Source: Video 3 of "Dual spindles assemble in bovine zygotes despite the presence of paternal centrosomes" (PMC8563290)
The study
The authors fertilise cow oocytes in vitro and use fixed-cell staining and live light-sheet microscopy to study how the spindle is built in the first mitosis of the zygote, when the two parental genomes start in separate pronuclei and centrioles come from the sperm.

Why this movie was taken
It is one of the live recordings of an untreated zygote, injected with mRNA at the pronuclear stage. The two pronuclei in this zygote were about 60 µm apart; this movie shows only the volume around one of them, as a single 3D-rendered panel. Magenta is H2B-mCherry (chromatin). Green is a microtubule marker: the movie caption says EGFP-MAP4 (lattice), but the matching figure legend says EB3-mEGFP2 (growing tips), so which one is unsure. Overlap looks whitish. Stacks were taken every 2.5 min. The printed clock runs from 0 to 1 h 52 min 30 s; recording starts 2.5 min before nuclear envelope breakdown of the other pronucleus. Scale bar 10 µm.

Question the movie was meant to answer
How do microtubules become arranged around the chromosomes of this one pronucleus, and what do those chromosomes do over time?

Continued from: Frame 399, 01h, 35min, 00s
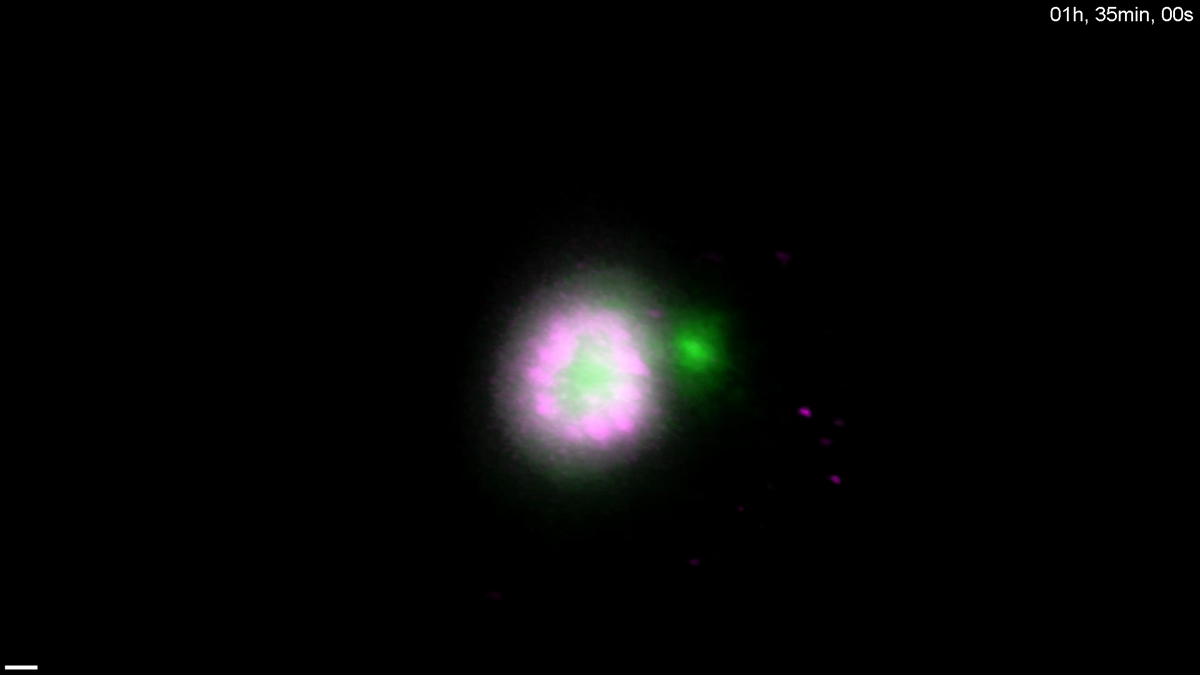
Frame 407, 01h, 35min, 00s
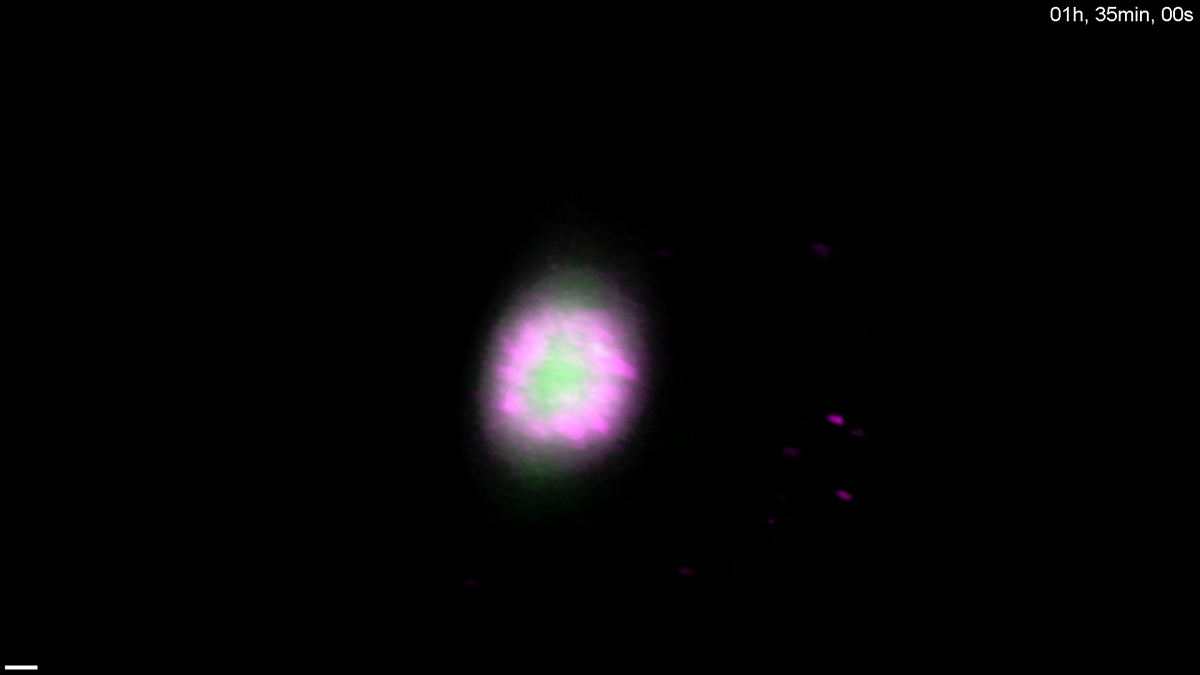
The spindle is unchanged, because the clock is still stopped at 1 h 35 min, but the turning volume now looks almost along its axis. The focused pole slides toward the ring of chromosomes, overlaps its rim as a pale streak, and is then no longer distinguishable. It has not disassembled: its signal now falls along the same line of sight as the brighter chromosomes and spindle microtubules. This view alone does not tell whether the pole lies in front of the plate or behind it. The small unaligned H2B piece is lost against the rim in the same way.

The microtubule signal in the ring's centre stays in place as the pole passes out of sight at the edge, which strengthens the view that the pole is not its source. The diffuse signal now surrounds the ring more evenly, fitting a broad, unfocused half-spindle roughly coaxial with the plate. That half alone could fill the centre in projection, so this view does not prove that microtubules pass through the ring.

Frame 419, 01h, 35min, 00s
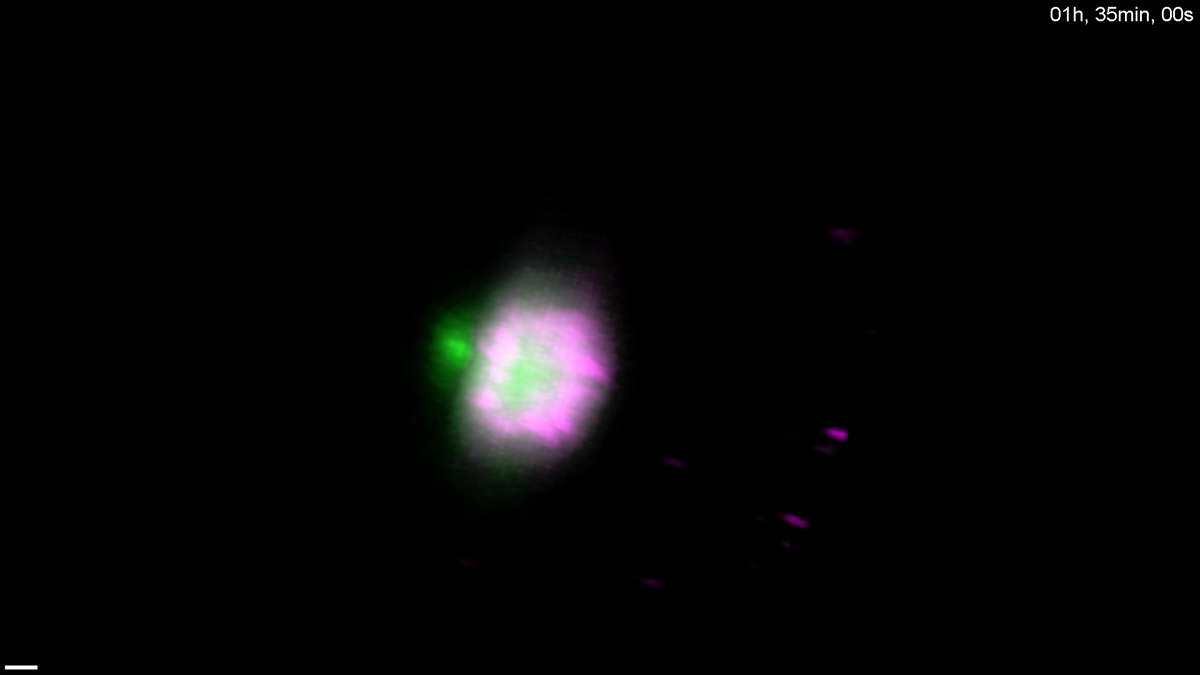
The spindle itself is unchanged, since the clock is still stopped at 1 h 35 min, but the turning volume brings its focused pole back into view. Microtubule signal first appears as a pale patch over the ring's rim, then separates into a bright focus with a fuzzy halo just outside the chromosomes. This confirms that the pole had only been hidden in projection, and the halo fits a centrosome-like aster, although there is still no centriole marker.

The microtubule signal in the ring's centre stays within the chromosomes while the pole moves out past them, so the two are separate parts of the array. The centre is probably the axial bundle, the unfocused half projecting there, or both. No second focus emerges elsewhere around the ring, so the spindle still looks organised by one sharp pole and one broad, unfocused half. The small gap between pole and ring here reflects the near-axial view, not spindle shortening.

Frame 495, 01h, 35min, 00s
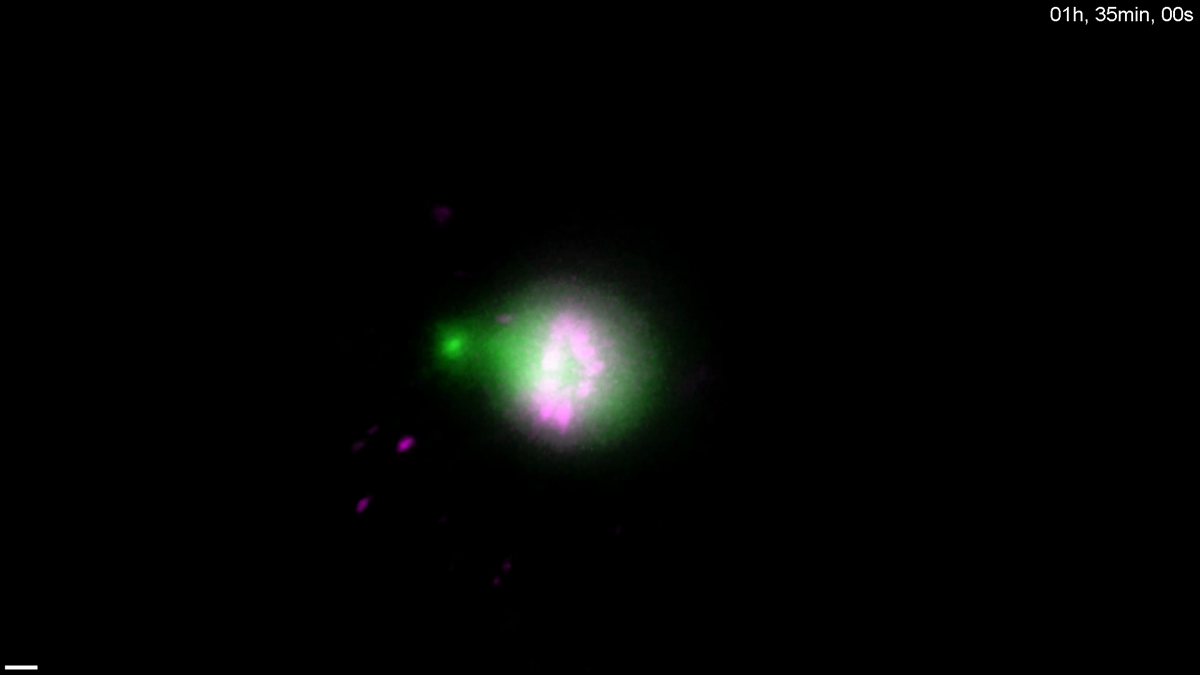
The spindle is unchanged, since the clock is still stopped at 1 h 35 min, but the volume now turns through a full side view, which shows its asymmetry most clearly. The ring of chromosomes closes into one narrow, slightly kinked band, then opens again at the opposite tilt. This is further evidence for metaphase, because separated chromatids should leave a gap edge-on.

The focused half tapers from the plate to an aster-like pole nearly 50 µm away. The far half is a rounded dome whose faint edge reaches roughly two-thirds as far from the plate and has no focus. A likely explanation is that a centrosome draws out one half, while chromatin-nucleated microtubules, sorted by motors, form the other.

Microtubule signal lies inside the ring at both tilts, supporting microtubules running through it, though either half could project there. The unaligned H2B piece reappears between pole and plate, near the spindle's edge, confirming that it had only been hidden.

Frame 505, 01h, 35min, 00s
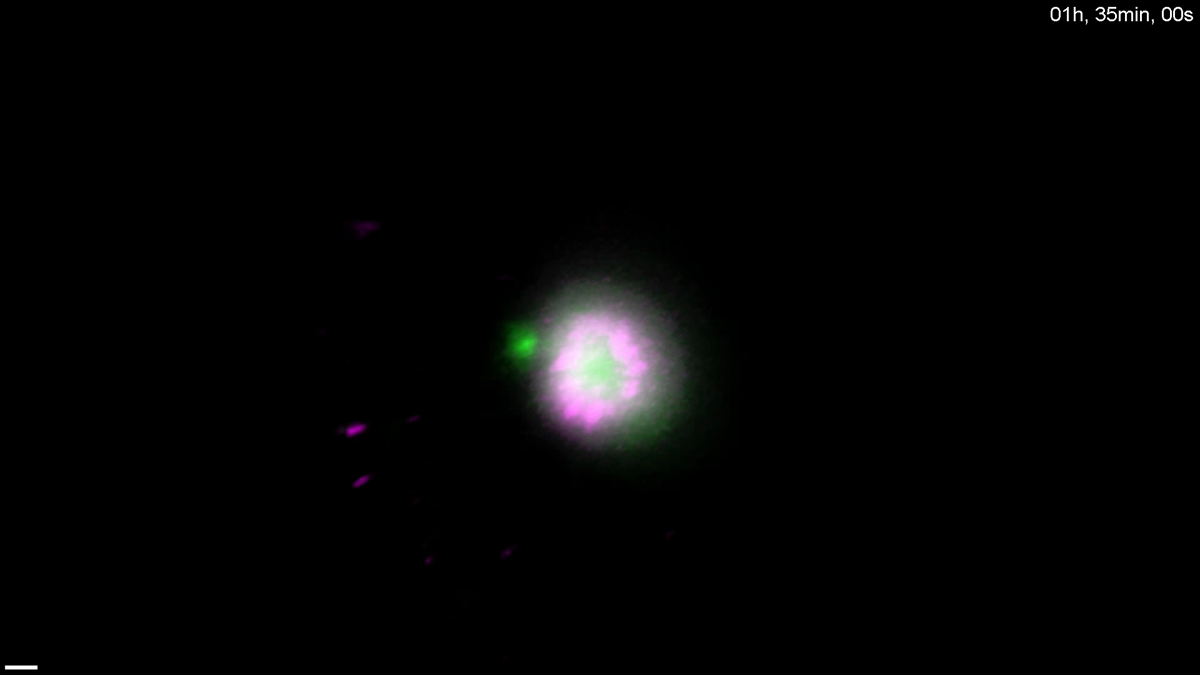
The spindle has not changed, because the clock is still stopped at 1 h 35 min; the volume has turned past edge-on to show the opposite face of the metaphase ring. From this face too, the chromosomes of this one genome form a lumpy, nearly closed circle around a centre of microtubule signal. That supports a true ring over a curved plate, although a see-through rendering makes opposite faces partly mirror images rather than independent evidence.

The focused pole projects closer to the rim as the circle opens, and the microtubule wedge joining them seems to vanish. This is foreshortening, not detachment or shortening. The pole was probably behind the plate in the earlier face-on view, so it should now lie in front. The tapered half may therefore contribute more of the central signal here, and the unfocused half less, so neither view alone proves that microtubules cross the ring. The unaligned H2B piece again merges with the rim in projection.

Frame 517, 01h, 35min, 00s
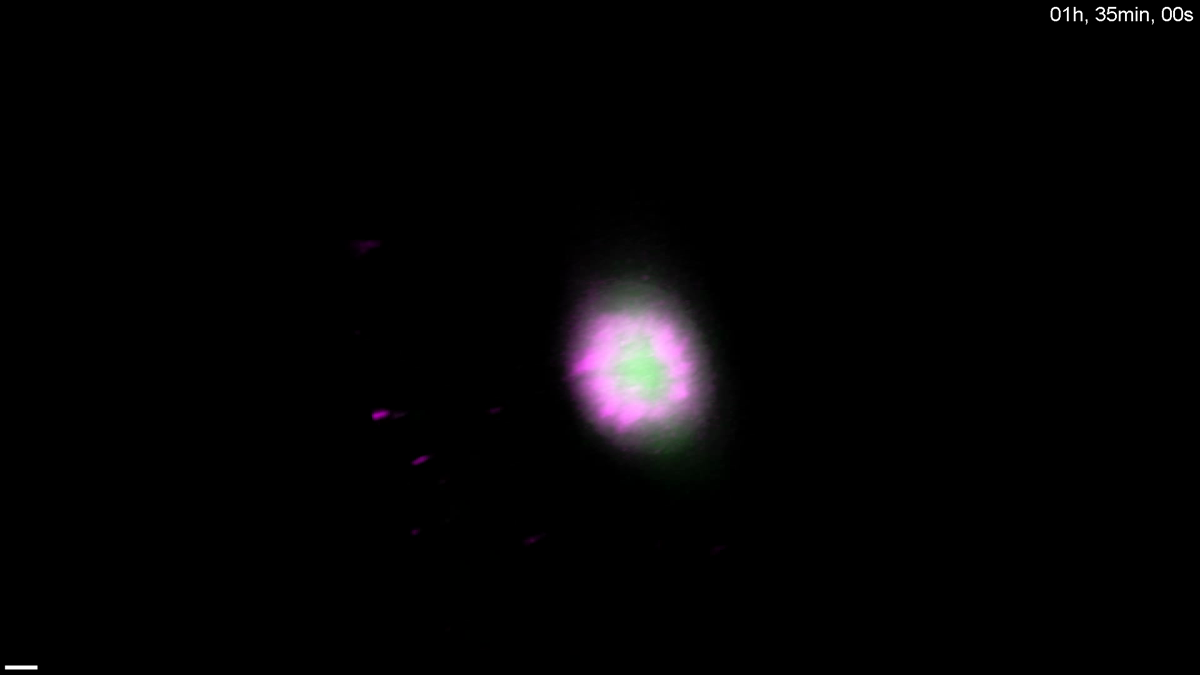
The spindle is unchanged, since the clock is still stopped at 1 h 35 min, but the turning volume again looks nearly along its axis, now from the opposite face. The focused pole slides inward over the ring of chromosomes, pales to a small spot on its rim, and can no longer be picked out. Its aster has not disassembled; its signal is merging with that of chromosomes and microtubules along the same line of sight.

The pole fades from both faces, so overlap with the brighter chromosomes and microtubules is enough to hide it, whichever side of the plate faces the viewer.

Microtubule signal already filled the ring's centre while the pole was outside, and it persists as the pole crosses the rim. It therefore comes largely from elsewhere in the spindle, probably an axial bundle, the unfocused half, or both. The chromosomes still form a closed ring, as expected at metaphase.

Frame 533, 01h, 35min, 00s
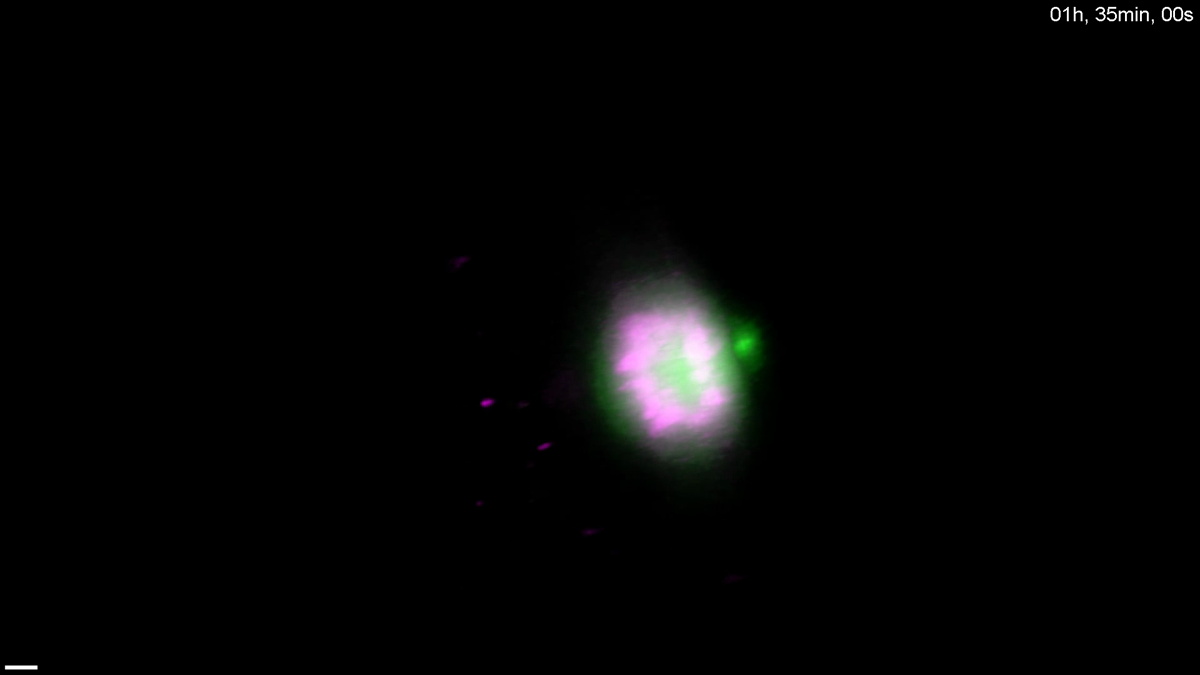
The spindle is unchanged, because the clock is still stopped at 1 h 35 min; as the volume turns away from its near-axial view, the two halves separate to opposite sides of the chromosome ring. The focused pole first shows as a pale spot on the rim, then moves clear as a bright focus with a small halo, confirming that it had only been hidden by overlap. At the same time a smooth crescent of microtubule signal emerges beyond the opposite rim and thickens, with no focus in it. This paired appearance is what a centrosome-like pole on one side of the plate and a broad, probably chromatin-nucleated dome on the other should give.

The rim nearest the pole turns whitish, probably because the tapering half, and perhaps the unaligned chromosome, now project over it. The ring narrows through tilt, yet its centre keeps microtubule signal, compatible with an axial bundle, though the two halves still overlap there.

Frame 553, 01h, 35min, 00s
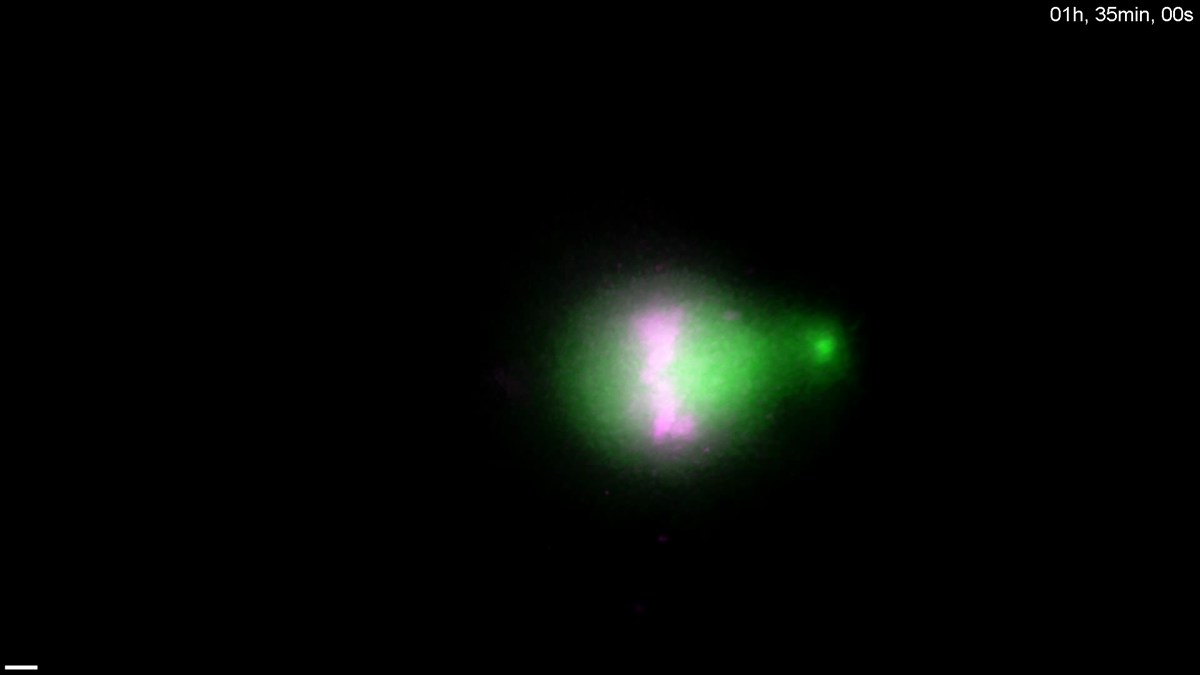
The spindle is unchanged, since the clock is still stopped at 1 h 35 min, but the turning volume brings back a side view that shows where its microtubules are concentrated. The chromosome ring closes into one narrow band without a gap, again fitting metaphase. The unaligned H2B piece reappears between plate and pole, near the spindle's edge.

The focused half is not simply a cone fanning out from its pole. Its microtubules are densest in a broad mass against the chromosomes, thin through a neck, then brighten again at the focus, about 50 µm from the plate. Chromatin-driven nucleation probably builds much of this mass too, with the likely centrosome gathering some microtubule ends into a pole, although greater depth near the plate could exaggerate the density. As the ring closes, the brightest signal separates onto the pole side, so this mass probably also supplied part of the central signal seen when the ring was viewed face-on.

The unfocused dome fades gradually rather than ending in a pole, and its faint edge lies roughly two-thirds to three-quarters of the pole's distance from the plate.

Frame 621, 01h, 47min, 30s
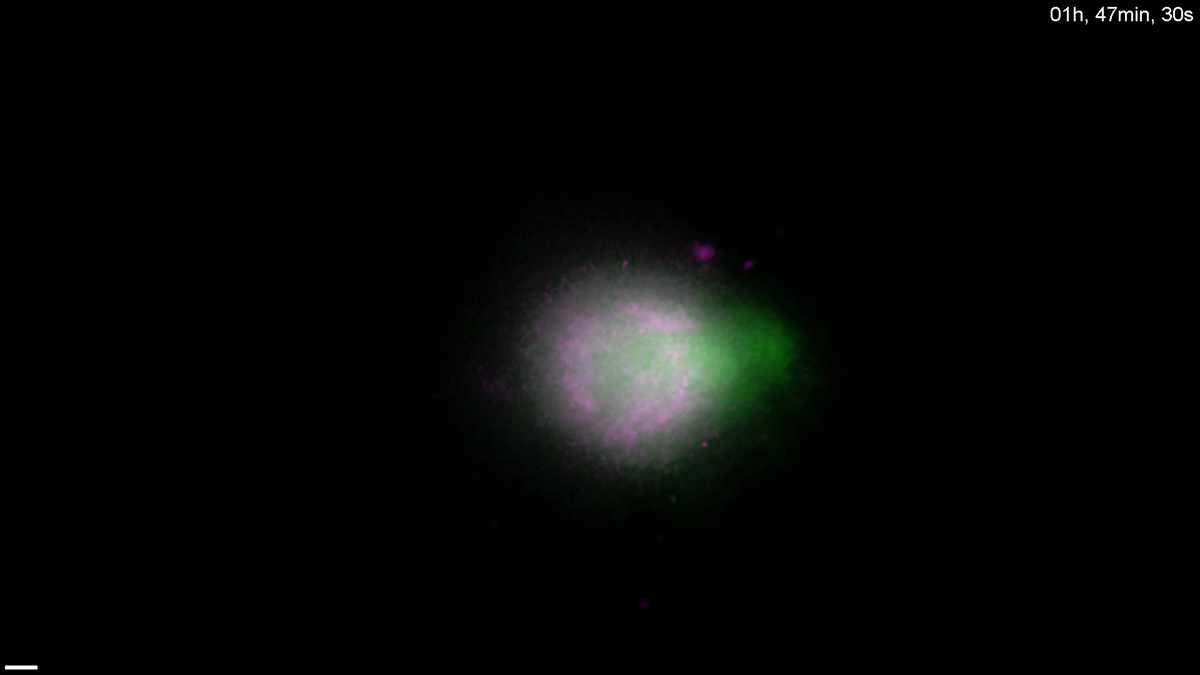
The chromosomes of this one genome have entered anaphase, and the evidence fits sister chromatids separating along the spindle axis. With time running again, the plate stays tight at 1 h 37.5 min, loosens slightly by 1 h 40 min and is clearly spreading by 1 h 42.5 min. By 1 h 47.5 min, H2B forms two main arcs about 26 µm apart, with microtubule signal between them and chromatin still bridging them at the sides. A plate turning face-on could also look ring-like, but that would bring the pole onto the rim, and it stays well outside. The companion recording of the other genome shows its chromatids already parted at 1 h 42.5 min, so the two distant spindles divide almost together.

The near arc lies about 29 µm from the pole, against about 49 µm for the plate. Most of that shortening comes from the pole moving inward, by about 15 µm, while the far arc moves outward by more than 20 µm. The zygote's outline holds still, so the changes belong to the spindle. The pole has dimmed and spread, perhaps as falling Cdk1 activity lets the likely centrosome shed nucleating material. Weaker H2B may reflect dispersal or imaging fluctuation.

The unaligned H2B piece can be followed outward from the spindle's edge as anaphase proceeds, and is probably one of the pieces now outside the main mass, left out of segregation.

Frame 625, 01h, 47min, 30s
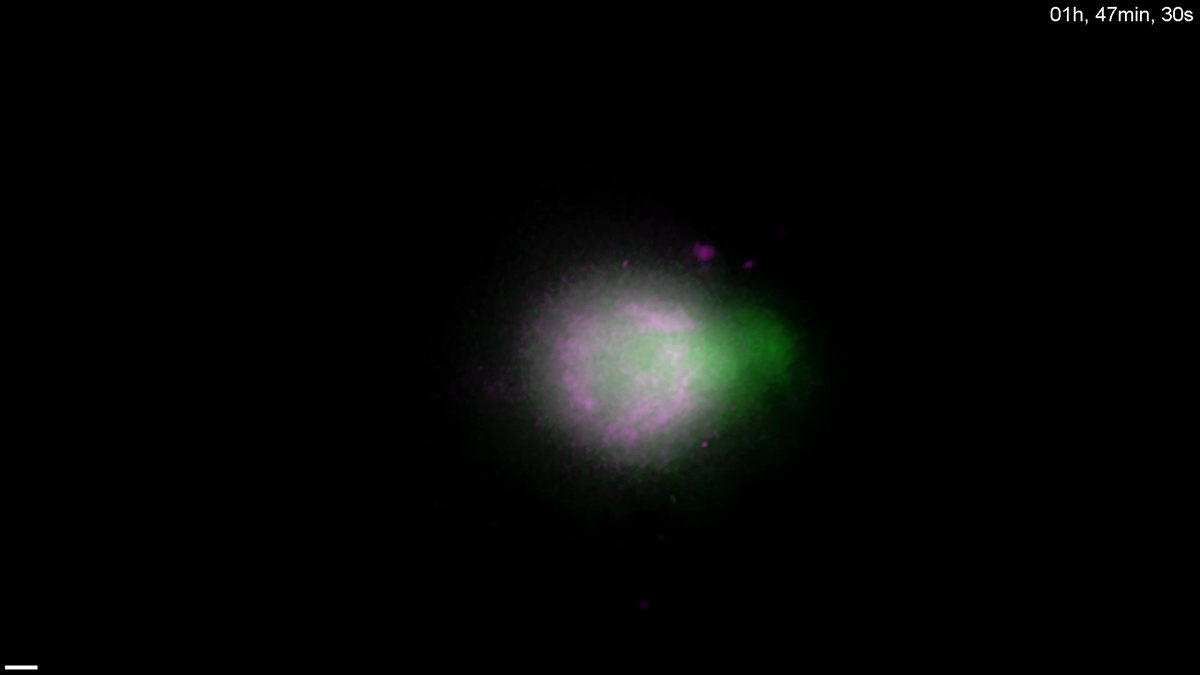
The spindle and chromosomes are unchanged, because the clock still reads 1 h 47.5 min and H2B, the microtubules and the pole keep the same positions. No further segregation can be inferred.

The held view shows early to mid anaphase with the chromatids not yet cleanly sorted. The two H2B arcs are joined by chromatin along both sides, making a nearly closed, lumpy outline, as lagging or widely spread chromatids would in projection. A tilted ring of unseparated chromosomes is unlikely, because a tilt that opened the ring this far should bring the pole close to its rim. Microtubule signal inside the outline grades continuously into the half-spindle leading to the broad pole, with no distinct band midway between the arcs, so a midzone is not resolved.

The two H2B pieces beyond the pole-side edge lie where little microtubule signal is visible. If either is a chromosome, it is probably poorly attached, but these pieces may not belong to the spindle.

